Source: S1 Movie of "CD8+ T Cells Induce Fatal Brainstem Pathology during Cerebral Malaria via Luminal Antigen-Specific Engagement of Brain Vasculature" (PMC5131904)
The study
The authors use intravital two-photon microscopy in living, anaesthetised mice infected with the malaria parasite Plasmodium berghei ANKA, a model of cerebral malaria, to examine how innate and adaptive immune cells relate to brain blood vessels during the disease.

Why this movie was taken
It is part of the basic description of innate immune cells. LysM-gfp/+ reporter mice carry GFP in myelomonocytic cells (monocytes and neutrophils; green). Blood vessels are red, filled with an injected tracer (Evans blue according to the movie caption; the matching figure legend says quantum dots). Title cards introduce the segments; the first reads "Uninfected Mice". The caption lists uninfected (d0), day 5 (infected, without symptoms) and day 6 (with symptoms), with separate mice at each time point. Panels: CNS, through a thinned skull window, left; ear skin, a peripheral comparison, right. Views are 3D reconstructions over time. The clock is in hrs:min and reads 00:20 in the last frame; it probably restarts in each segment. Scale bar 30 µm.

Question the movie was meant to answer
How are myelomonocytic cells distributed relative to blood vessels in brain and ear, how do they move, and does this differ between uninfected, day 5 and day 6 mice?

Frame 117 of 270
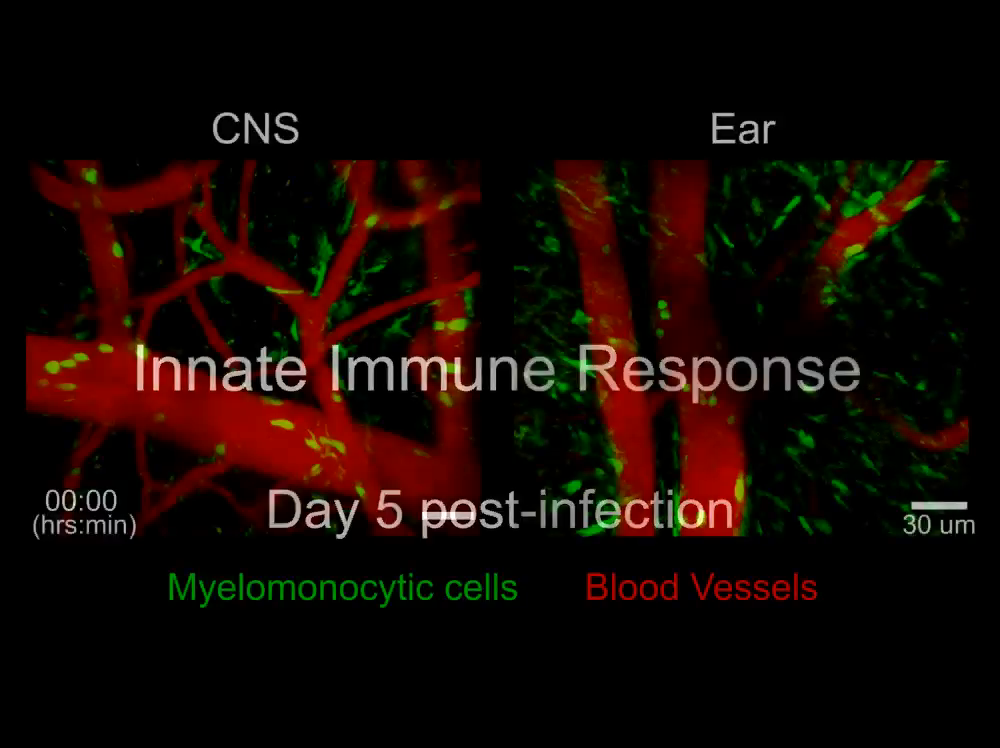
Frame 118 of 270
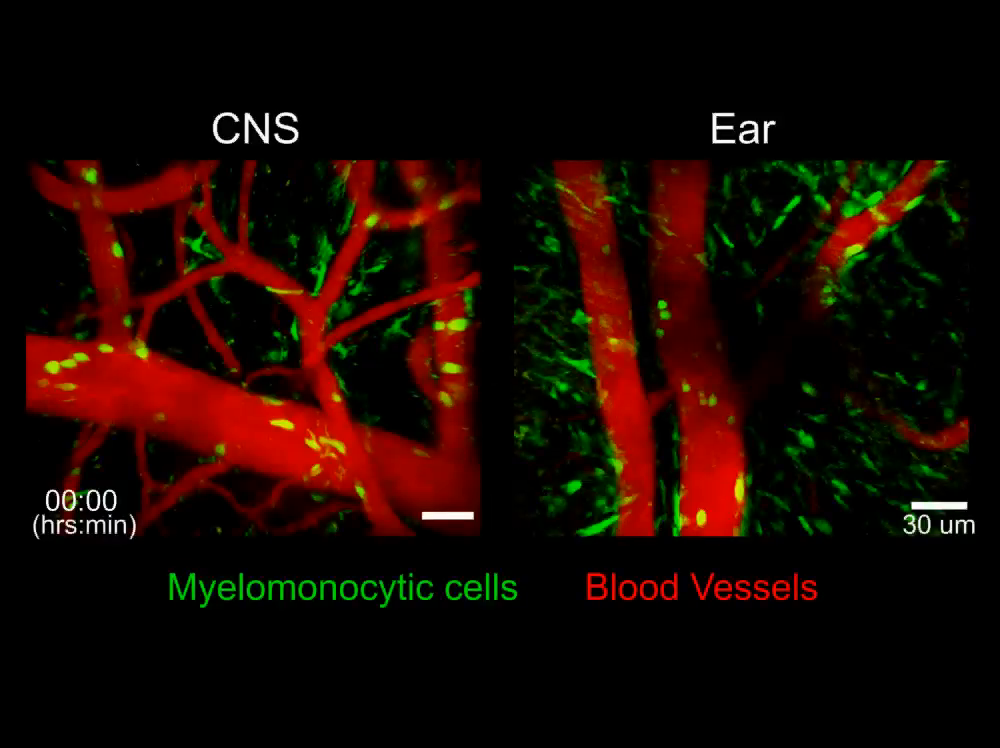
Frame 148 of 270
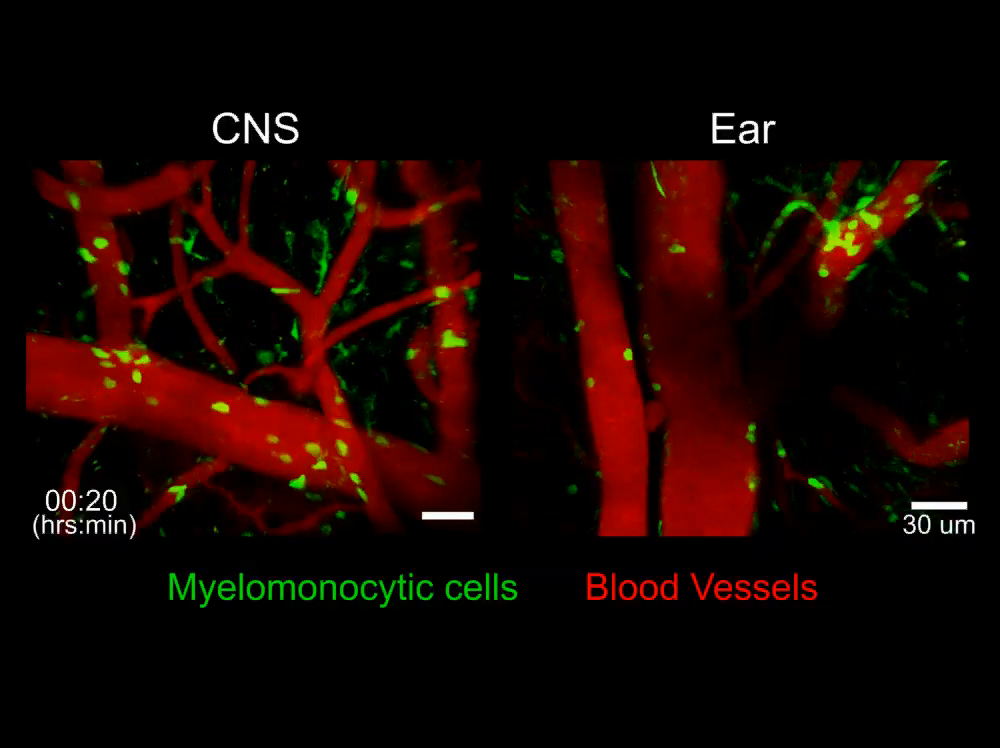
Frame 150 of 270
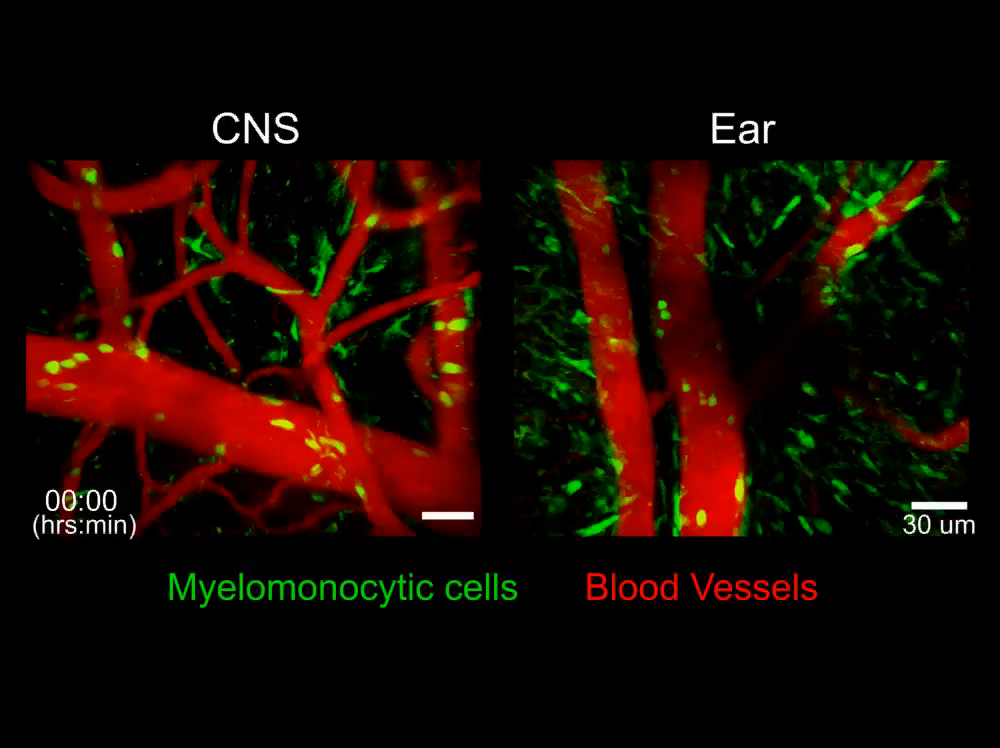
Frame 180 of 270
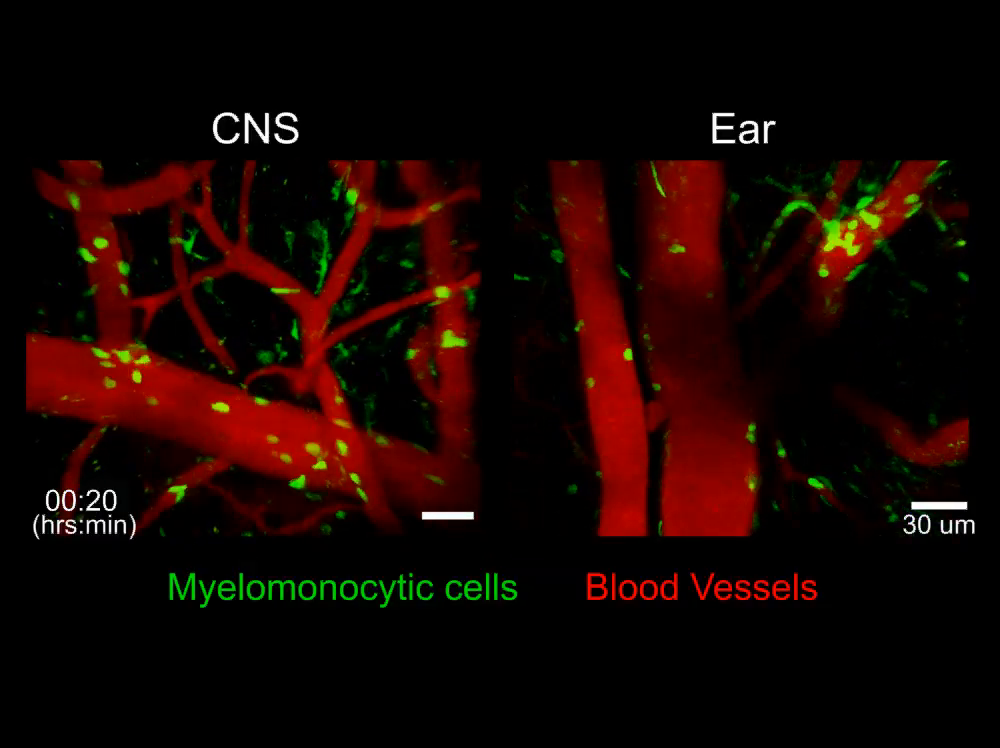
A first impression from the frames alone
Two thin rod-like GFP cells follow the same curved path minutes apart, partly where no plasma tracer is seen. Seen: a thin cell about 20-25 µm long leaves the smaller vessel and moves over other vessels and gaps at roughly 7-8 µm/min. A second cell of the same shape later arrives along the same curve and ends almost where the first began. Inference: a shared channel exists. It could be a capillary that admits leukocytes but little plasma tracer, a lymphatic, or a meningeal matrix track. An unperfused capillary carrying leukocytes before symptoms would point to early microvascular perfusion failure. A track outside the blood would mean meningeal trafficking. The background explains neither.

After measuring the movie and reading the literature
Rod-shaped blood cells creep along a hidden capillary
In the brain of one malaria-infected mouse before symptoms, two white blood cells squeezed into thin rods creep, one after the other, along a narrow curve that shows almost no blood tracer, most likely a capillary too thin or too poorly filled to be seen at the movie's display setting.

What cannot be tested comes first. The movie has no vessel-wall label, no depth and a clipped tracer display, so neither a capillary lumen nor a failure of flow can be proved.

What is seen: in the brain of one mouse at day 5 after infection, before symptoms, 2 of 2 tracked rod-shaped GFP cells move on one line of about 148 um. The loop is played twice, so each passage counts once. The first cell, 17-26 um long and about 4-5 um wide, moves at about 8 um/min across vessels and dark gaps. The second appears at the far end as a short stub, stretches into a rod and moves at about 7 um/min to where the first began. They overlap for only about one cell length, but there the centrelines agree within 1 um, a match that random placement gives in 0.3% of cases.

The likely biology is a leukocyte squeezed into a capillary. At its exit the first cell becomes a compact block over a tracer-filled vessel and one time point later is gone; a brighter neighbour gains only about 11% of the lost GFP. Release into flowing blood is an inference from this single exit. In S2 (day 6), one rod creeps along a curve with a dim red capillary visible ahead of and behind it. A second leukocyte stops near the mouth and does not follow it through, so S2 supports the cell shape and the vessel, not the shared passage.

The evidence against: in the clean gap there is no tracer line (0.39 +/- 0.60 grey levels above flanks, 15 time points), although a faint capillary in the same field reads about 21. This channel is thus emptier than the comparisons. It may be poorly perfused, thinner, deeper, or not a blood vessel; a matrix, perivascular or lymphatic track stays possible. No tracer-free rods were detected in the day-6 field of S1, and none of any kind in the uninfected field, which has too few moving cells to count as a control. A link to infection is untested.

The paper describes patrolling in the lumen and, in S2, cells in a capillary, but not this passage in the text I read or in Figs 1 and 2 or S2 Fig. Sausage-shaped neutrophils in poorly perfused skin capillaries are published, and occluded, tracer-free brain vessels have been seen in malaria. Nothing I opened shows slow leukocyte transit of a brain capillary at day 5. What is new is therefore small: one channel in one mouse.

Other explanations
1. Unperfused (stalled) capillary: about 30% overall, counted inside the 75%. For: no tracer line in gap 2, lower than a faint capillary in the field; cells move at 7-8 um/min against a published RBC speed of about 2 mm/s. Against or untested: 76% of samples clipped at zero, no wall label.

2. Extravascular track (collagen, nerve or perivascular edge): about 15%. For: no tracer line; it passes over or under other vessels. Against: constant rod shape, and change of shape with loss of the cell at a blood vessel. It could also have left the imaged depth.

3. Lymphatic or skull-dura channel: about 6%. For: tracer-free tube in a view through bone. Against: cell width of 3.6-5.6 um and an end at a blood vessel in projection. No LYVE-1 label, so not excluded.

4. Unrelated paths at different depths: about 4%. For: overlap is only one cell length, depth unknown. Against: sub-micron match in overlap, 0.3% by random placement.

5. Replay, drift or projection artefact: rejected as the cause; both cells are in the first pass, drift at most 0.1 px.

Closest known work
Nearest, PMC4192594 (opened): neutrophils 'elongated like sausages' crawl in capillaries under 10 um in S. aureus skin infection, with about 35-40% of capillaries occluded. Same: shape, confinement, poor filling. Differs: skin, bacteria, wall labelled. What is left as new: the organ and disease (brain, day 5 of PbA), and two cells in turn on one line.

PMC3486917 (opened): occluded brain vessels excluding plasma marker in malaria at over 50% parasitaemia; stretched parasitised red cells in a capillary. Differs: red cells.

PMC4256476 (opened): leukocytes crawl in postcapillary venules; complete occlusion not observed in ECM; no rheological change in venules or arterioles at day 5. This speaks against early perfusion failure in those vessels; capillary leukocyte transit not found in the passages read.

PMC4102563 (opened): monocytes roll and adhere in pial venules from day 5-6; no capillary transit found in the passages read.

PMC7062284 (opened): monocytes crawl in brain postcapillary venules, also in naive mice.

PMC7753044 (opened): LysM-GFP neutrophils crawl along perivascular regions after LPS and re-enter vessels; nearest support for the extravascular rival.

Abstracts only: PMC11710454 (neutrophils stalling brain capillaries); PMC7220926 (paired neutrophils take alternate branches at capillary bifurcations).

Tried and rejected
Replay as a repeat: rejected, frames 149-180 duplicate 118-148. Drift: rejected. Red under cells as a depth clue: luminal cells and rods both lower or mottle red, so it is uninformative; the drop of red under the S2 rod has the same weakness. Red loss at 30-46 um along the path as tracer leaving the channel: dropped, because it runs on the edge of the Y vessel, which dims overall. Merging of cell 1 with the neighbouring bright cell: tested because that cell's area rose from 217 to 295 px; only about 11% of the lost GFP is accounted for. Red in gap 1: vessel-edge blur. Rod detector: d0 0 detections; d6 26, all over tracer; S2 50, tracer-free ones included. The d0 zero is weak (few moving cells), and the d6 S1 field speaks against a general behaviour. A 37 px (22 um) rod at (276,249) in frame 145 appears at one time point only and was not used.

